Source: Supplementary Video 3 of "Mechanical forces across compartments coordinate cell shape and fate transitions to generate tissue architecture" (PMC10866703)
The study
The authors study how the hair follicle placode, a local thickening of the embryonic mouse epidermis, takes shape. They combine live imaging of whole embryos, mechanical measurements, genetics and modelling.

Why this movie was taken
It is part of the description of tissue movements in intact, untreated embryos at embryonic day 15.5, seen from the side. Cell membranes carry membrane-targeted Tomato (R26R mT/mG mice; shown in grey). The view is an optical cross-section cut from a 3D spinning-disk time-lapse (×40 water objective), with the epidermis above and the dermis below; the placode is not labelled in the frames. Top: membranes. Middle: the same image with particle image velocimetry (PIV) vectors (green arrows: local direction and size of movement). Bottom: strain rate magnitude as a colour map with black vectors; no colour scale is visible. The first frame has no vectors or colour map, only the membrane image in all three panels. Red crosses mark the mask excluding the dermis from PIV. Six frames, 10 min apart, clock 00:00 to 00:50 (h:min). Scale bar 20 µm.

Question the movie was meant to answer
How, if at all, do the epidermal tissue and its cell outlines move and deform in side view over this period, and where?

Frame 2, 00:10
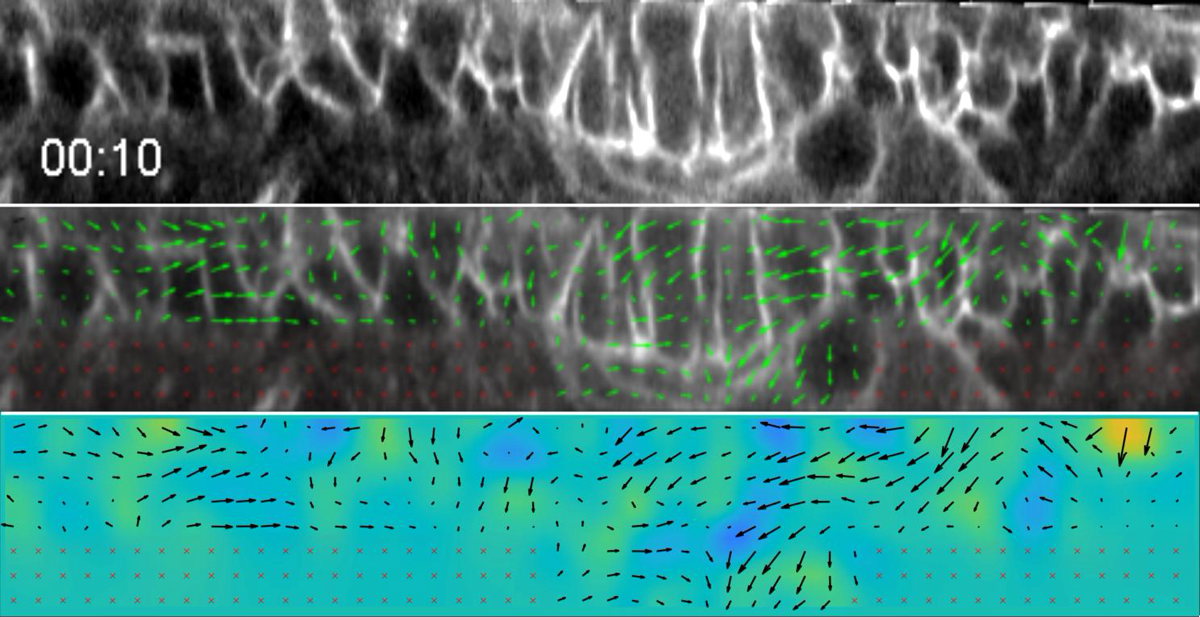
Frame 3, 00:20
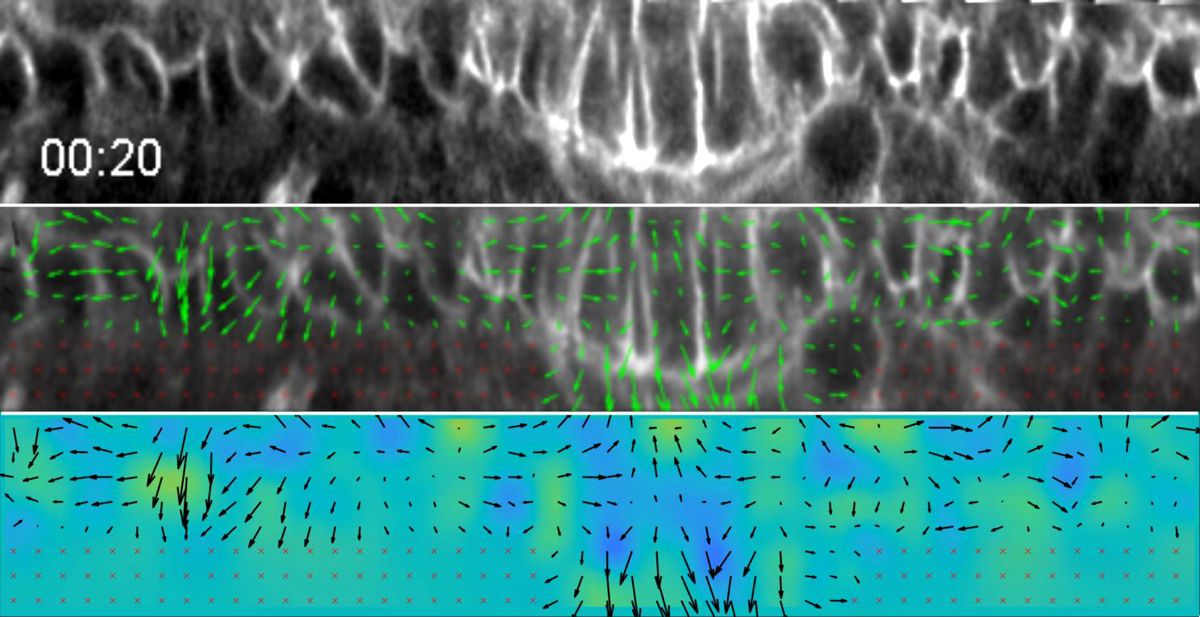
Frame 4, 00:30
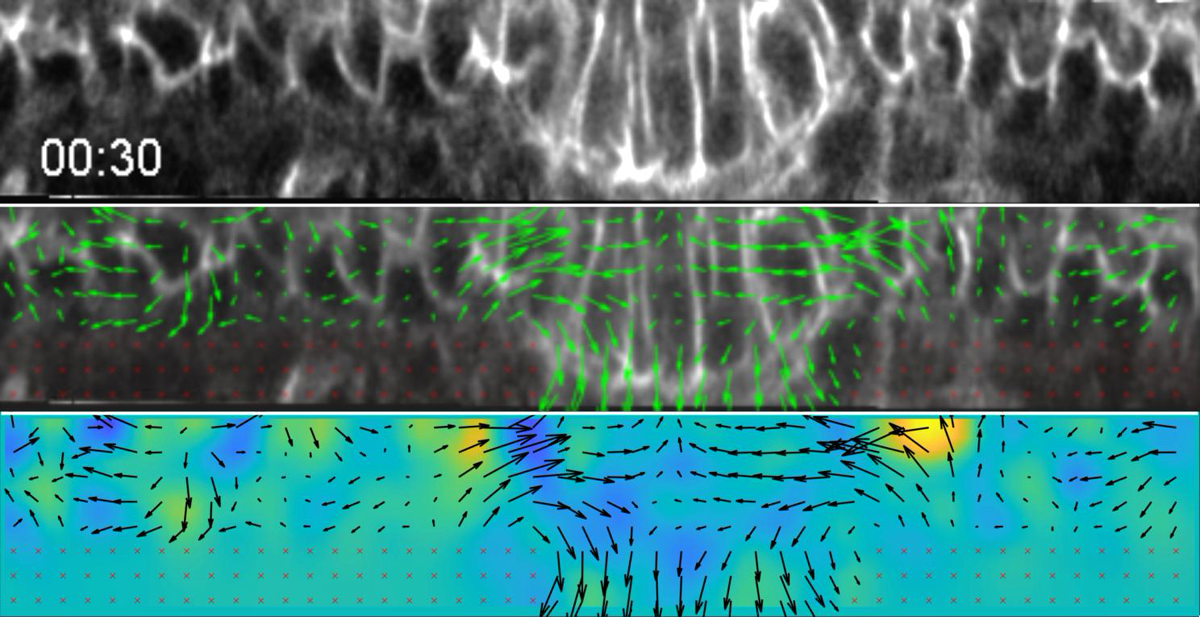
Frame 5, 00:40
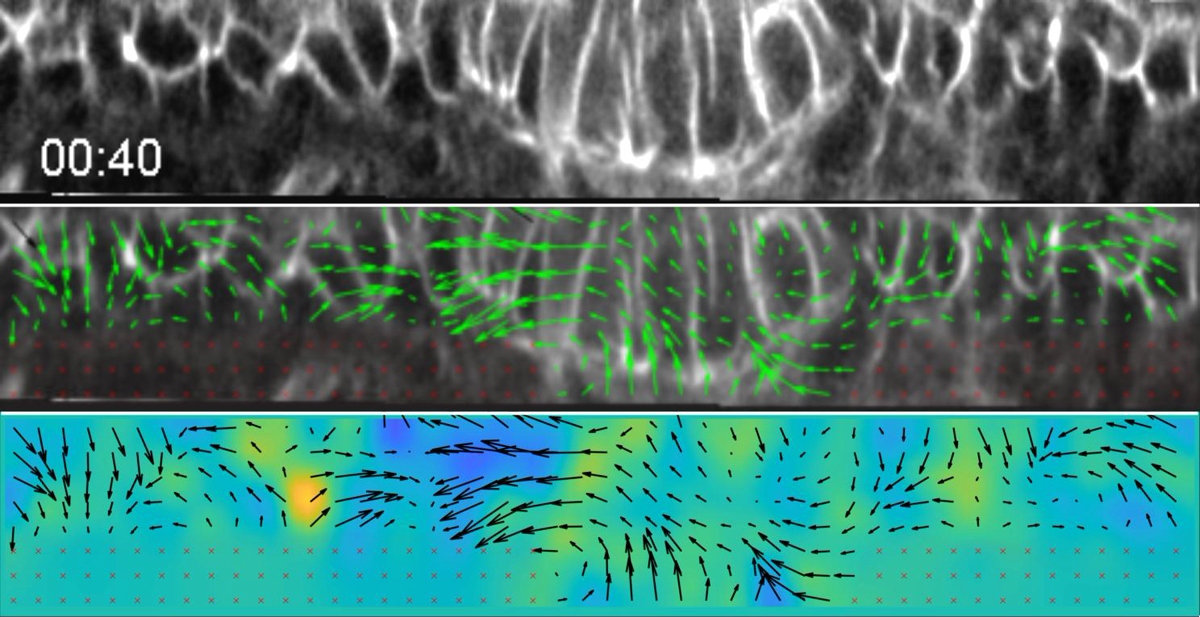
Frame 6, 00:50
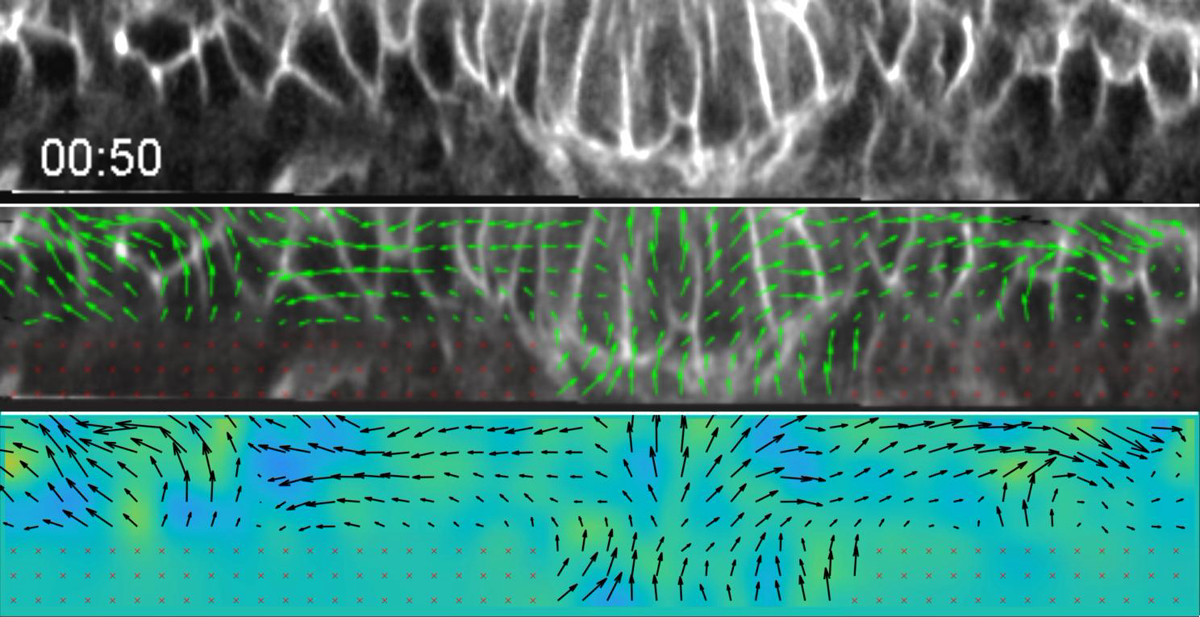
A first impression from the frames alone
Paired opposite strains straddle the placode rim at peak narrowing. Seen: at 00:30 the longest vectors converge from both upper margins. Tissue just outside is at the sideways-widening extreme, and at one margin it directly abuts the sideways-narrowing extreme just inside; at the other margin the inner partner is weak. Inference: the rim or placode may pull neighbours inward and stretch them, whereas neighbours pushing inward would be expected to be compressed. A local mechanical boundary, such as a contractile rim or a stiffness step, could produce this. Blurred outlines at one margin make the size of the vectors insecure.

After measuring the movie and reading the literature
Skin around a contracting hair bud may stretch
The paired stretch and squeeze patches at the edge of an embryonic hair bud are not confirmed in the cell outlines on either side, although one side does widen, and in a second bud three of six contractions came with a clear, mild stretch of the surrounding skin.

Three tests that a mechanical-boundary claim needs could not be run: following cells in 3D, cutting the epidermal rim at E15.5 during an inward stroke, and watching myosin live. The two that could be run came out mixed.

When a patch of epithelium shrinks while joined to its neighbours, those neighbours should lengthen towards it. The reader saw widening outside both upper margins of a hair placode at 00:30, with narrowing inside one, and suggested a mechanical boundary. The colours are there, and the published Fig. 2c shows them.

First test: do cell outlines show it? A pair is confirmed at 0 of 2 rims. On the left, inner cells blur for one frame and return, neighbouring windows give +16 and -17 pixels, and one junction appears midway between two earlier ones, so direction is ambiguous. The Methods say the sagittal window was smaller than the junction spacing and vectors were smoothed. On the right, the outer span widens from 46 to 61 pixels and stays wide, but tissue inside does not narrow. Poor matching and a vanishing dermal cell leave a plane change open.

Second test: does it recur? No sharp rim pair was seen in the top view; strain there changes sign smoothly. A broad radial stretch of the surround is positive in 5 of 6 intervals in which one E15.5 placode shrank, but clear in only 3 of 6. One strongly shrinking interval had none. The correlation is -0.73, falling to -0.37 without the three strongest intervals; 5 of 309 distant control centres match it, though none matches its largest stretch. At E14.5 the sign agrees in 8-10 of 14 intervals, weakly and without controls.

What is seen is one-sided outer widening in one side-view placode and intermittent radial stretch around one top-view placode. Cause is untested. E14.5 cuts show the boundary under tension, against neighbours pushing, but ordinary epidermis recoils similarly. A squeeze by the dermal ring would also draw the surround inward, as in the paper's model. That the sharp pair is largely a tracking product, and that the colour bar has a units issue, are inferences.

The nearest paper is the source itself, which plots the map and reports neck contraction and boundary tension. Tooth placode work describes contractile tissue resisted by flanking epithelium. What remains new is small: an unstated stretch of the surround, needing more placodes.

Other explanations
A. Mechanical boundary (contractile rim or stiffness step). For: patches lie beside the dashed lines of Fig. 2c. Against: in the top view strain changes sign smoothly and the outer stretch is broad; E14.5 boundary and ordinary epidermis recoil similarly. E15.5 rim not tested. About 10%.

B. Squeeze applied from outside the placode cells (neighbours or dermal ring). For: in the paper's extrinsic-force model (Fig. 3f) the surrounding flow also points inward, so inward motion outside does not separate pull from push; E15.5 dermal-ring cuts show contractile fibroblasts (Fig. 2i). Against neighbours pushing: E14.5 circular boundary cuts recoil on both sides, indicating tension. Neighbours pushing about 10%; dermal squeeze about 35% and compatible with stretched neighbours.

C. Plane change or failed matching only. For: dermal cell vanishes, left outlines blur for one frame then return, poor block matches. Against: the right membranes stay identifiable and the widening lasts three frames. About 75% for the left inner extreme, about 35% for the right outer one.

D. Whole-image drift. Against: residual shifts below 2 px.

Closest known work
NEAREST: PMC10866703 (source, opened): same movie, plots the strain map, reports neck contraction and E14.5 boundary tension. Left as new: a statement that the E15.5 surround stretches radially as the placode shrinks, clear in 3 of 6 inward intervals of 1 placode.
PMC4784948 (Panousopoulou and Green 2016, opened in passages): contractile suprabasal tissue in tooth placodes recoils when cut, and flanking epithelium resists bending. Same idea, different organ; no neighbour strain map in the passages read.
PMC12768271 (ARHGEF3, opened in passages): hair placode budding; no rim strain in the passages read.
PMC7217937 (search abstract only): vertical telescoping in salivary gland and tooth; different mechanism.

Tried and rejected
My earlier wording counted '3 of 3 clear inward intervals'; the full count is 5 of 6 positive and 3 of 6 clear, because interval 10 (-0.033 inside, -0.0009 outside) had been left out. The last right-span value is 64 px in rows 35-50 (69 belongs to rows 50-65).
Global drift: too small. Top-edge dark wedge: in frame 2, not frame 4. Correlation of -0.97 discarded: both terms share a displacement. Separate zones give -0.73, but at the innermost surround choices (110-180 px) -0.61, and -0.37 without the three strongest intervals. Among nine centres, positive counts are 5 of 6 at eight and 4 of 6 at one. A 1/r far field fails. E14.5 separate zones: -0.46 and -0.37, interval 7 opposite in sign. The control fraction for sign agreement returned no value and is not used.

